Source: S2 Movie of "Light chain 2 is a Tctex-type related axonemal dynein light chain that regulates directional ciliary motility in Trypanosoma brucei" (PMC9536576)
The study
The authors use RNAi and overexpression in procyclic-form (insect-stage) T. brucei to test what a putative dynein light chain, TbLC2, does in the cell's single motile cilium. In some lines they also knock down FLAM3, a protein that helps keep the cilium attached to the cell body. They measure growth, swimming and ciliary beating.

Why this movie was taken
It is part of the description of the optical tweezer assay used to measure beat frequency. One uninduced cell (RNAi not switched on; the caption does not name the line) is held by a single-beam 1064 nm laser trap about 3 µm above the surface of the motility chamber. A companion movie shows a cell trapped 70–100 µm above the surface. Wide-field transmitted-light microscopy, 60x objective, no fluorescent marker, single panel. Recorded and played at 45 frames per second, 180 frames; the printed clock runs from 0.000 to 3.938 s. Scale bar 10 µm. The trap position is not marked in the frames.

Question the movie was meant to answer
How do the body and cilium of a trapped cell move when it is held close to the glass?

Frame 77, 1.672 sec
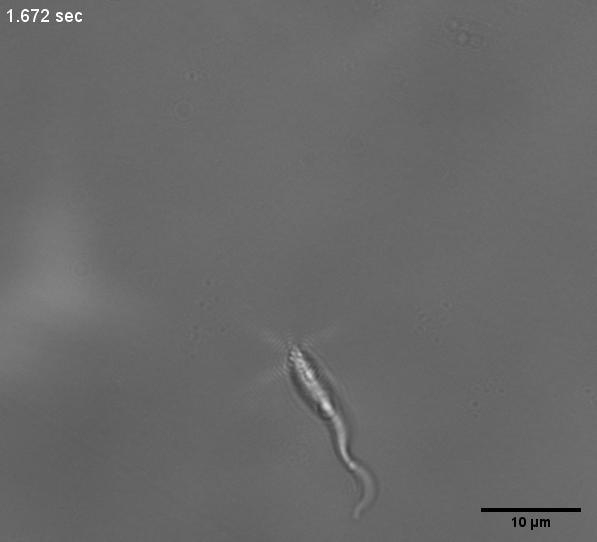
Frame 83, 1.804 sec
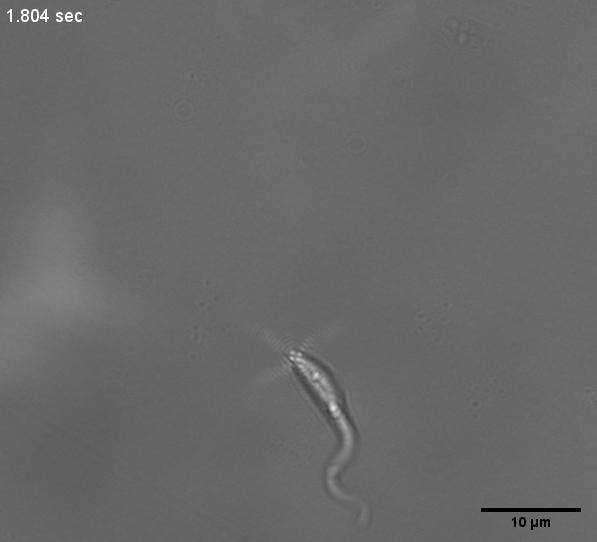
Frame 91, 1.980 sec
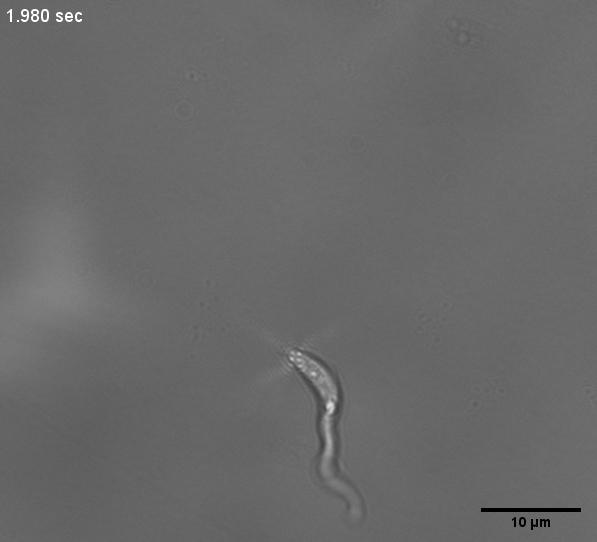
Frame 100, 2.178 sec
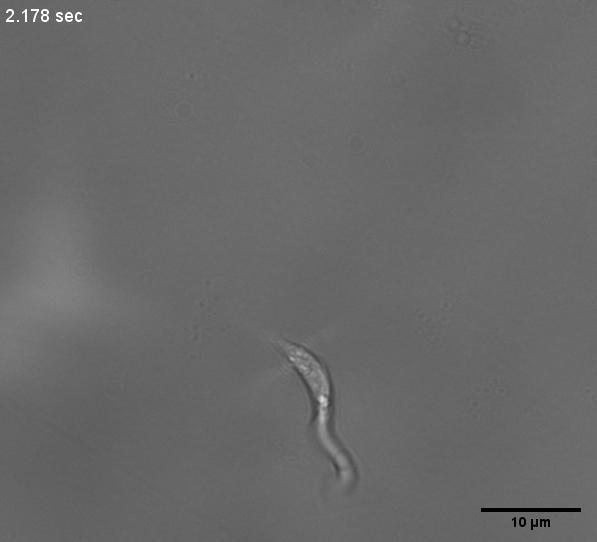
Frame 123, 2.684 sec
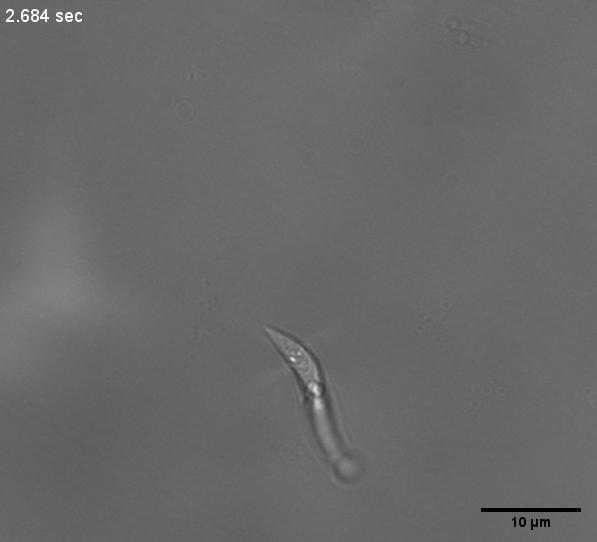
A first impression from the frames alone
The two edge-on views look different, which favours a one-way full roll of the held cell over rocking back and forth. The frames show the posterior crescent convex on one flank at first, nearly straight near frame 77, convex on the other flank by frames 91-128, straight again near frames 133-140, and back on the original side at the end. My summary could not say whether the cell keeps turning or rocks back. Focus gives a clue. At the first straight phase the visible posterior end is blunt and crowded with bright spots, while the anterior just beyond the refractile narrowing is fairly sharp. At the second, the posterior taper is sharp and the anterior blurs just beyond the narrowing. A rocking cell should pass back through the same edge-on view. A cell rolling one way should show first one face of its curve and then the opposite face, with opposite ends out of focus. The inference is roughly one slow turn during the movie, or about 40 beats per turn. Free-swimming trypanosomes are known to rotate about their long axis as they swim, so beat torque could still be turning a held body, slowly. A tilt with its own timing could mimic the focus difference.

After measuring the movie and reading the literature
Laser-held trypanosome seems to roll over once
In the one movie that can test it, a single trypanosome held by a laser beside glass seems to roll once right around its long axis instead of rocking back, although its paper says trapped cells do not turn about that axis.

What could not be tested comes first: there is one cell, one turn, one focal plane and no stalled-cilium control, and my loop-area test against shifted signals was uninformative.

A procyclic trypanosome is held by a laser close to glass. Its crescent-shaped posterior bows to one side, straightens, bows the other way, straightens again and returns. Did it roll right round, or rock back?

Part of the first reader's clue is optical. The bright dots at the blunt end stay at fixed image pixels while the cell moves; the authors say the laser reflects off the glass. The body also appears to slide about 2.5 um through the trap. Blunt against sharp is weak evidence.

Better marks exist. One granule keeps a steady distance behind the refractile narrowing. When the crescent first straightens, near frame 80, the granule is on the right; when it straightens again, near 140, it is on the left. It trails the bow in both transitions; a rocking body would retrace its path. The combined phase winds through about 365 degrees in nearly all of 35 choices of zero, but collapses in four. On the return the granule lies under the laser dots. Two measures avoid those dots. The dark halo beside the narrowing is reversed at equal bow in four of four bins of one to five frames, and the texture matches better mirrored than direct, though weakly.

Other measurements pull the other way. The halo does not regain its early value, early and late textures agree only weakly, some direct matches reach 0.42, and laser dots vary in brightness for other reasons. A bent cilium may darken one flank. I put a one-way full roll at about 0.7. Steady rolling is not shown. The beat is near 10 Hz, about 37-40 beats for the turn; what drives it is untested.

In the companion movie an upright cell turns twice, one way, at 0.55 Hz. This is related but not a repeat.

The paper says trapped cells do not rotate about their long axis, with spectra starting at 1 Hz, while its S2 caption says rotation is observable. Trapped trypanosomes turning about the trap are known, free ones roll, and trapped sperm roll. The remainder is a single case of roll in a flat-lying held trypanosome. It does not affect the paper's beat frequencies. Several turns in several cells, with an off-axis fluorescent mark and calibrated focus, would settle it.

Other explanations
1. Rocking out and back through the same view (about 0.12). Predicts the same side facing the viewer at both straight views. Granule and halo sides are both reversed and mirrored texture fits better than direct. For it: the granule's return lies under trap light, and the halo never regains its early value.
2. Active bending or posterior twist without net roll (about 0.13). Trypanosome bodies carry waves of alternating handedness, with ends counter-rotating, so a posterior twist could reshape the crescent. It does not simply predict same-sign lags in both transitions. Not excluded.
3. Tilt and sliding through the trap with little roll (about 0.05). Sliding or apparent-length change is real and helps explain the blunt end. Tilt alone should not move a mark from one flank to the other.
4. Trap-light artefact. Accepted for most bright dots; cannot by itself explain the halo or texture results, which avoid the dots.
Driver, a separate question: laser-driven versus beat-driven turning is untested.

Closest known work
Nearest: PMC4180810 (opened by passages). Optically trapped T. brucei make irregular or clockwise rotating motion about the trap, about 1 Hz, beat about 15 Hz. Same organism and method; passages read concern turning about the trap, not roll of a flat-lying body. What is left as new is only that roll, in one cell.
PMC9790903 (opened by passages): trapped human sperm roll longitudinally, right-handed when vertical. Same kind of motion in a trap; different cell.
PMC3499580 (opened by passages): free bloodstream trypanosomes rotate one way, 2.8 Hz, about 8 beats per turn. Free swimming, about five times fewer beats per turn.
PMC5308837 (opened by passages): chiral procyclic cells roll as they swim, attributed to drag on a chiral shape. Not held.
PMC10745224 (opened by passages): recounts alternating-handed waves and counter-rotating ends; supports rival 2.
PMC4288712 (opened by passages): simulation; no passage found on a held cell.
PMC3926395, PMC10400645: seen in search only.

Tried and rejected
Lattice spots as granules: fixed in the image. Spliced or repeated frames: frame differences even, none zero. Body width as a roll signal: nearly flat, 21-26 px. First two S1 azimuth measurements failed (wrong centre; spurious 360-degree jump), replaced by smoothed vectors. Circular-shift null for loop area: did not separate the real loop from shifted ones. Handedness from defocus: not attempted, no calibration. The reader's focus and bright-spot argument alone: insufficient because of trap light and sliding. An earlier draft of this report said 33 of 35 zero choices; the correct count is 31 of 35, and the share of phase in the two bursts is about four fifths, not half.

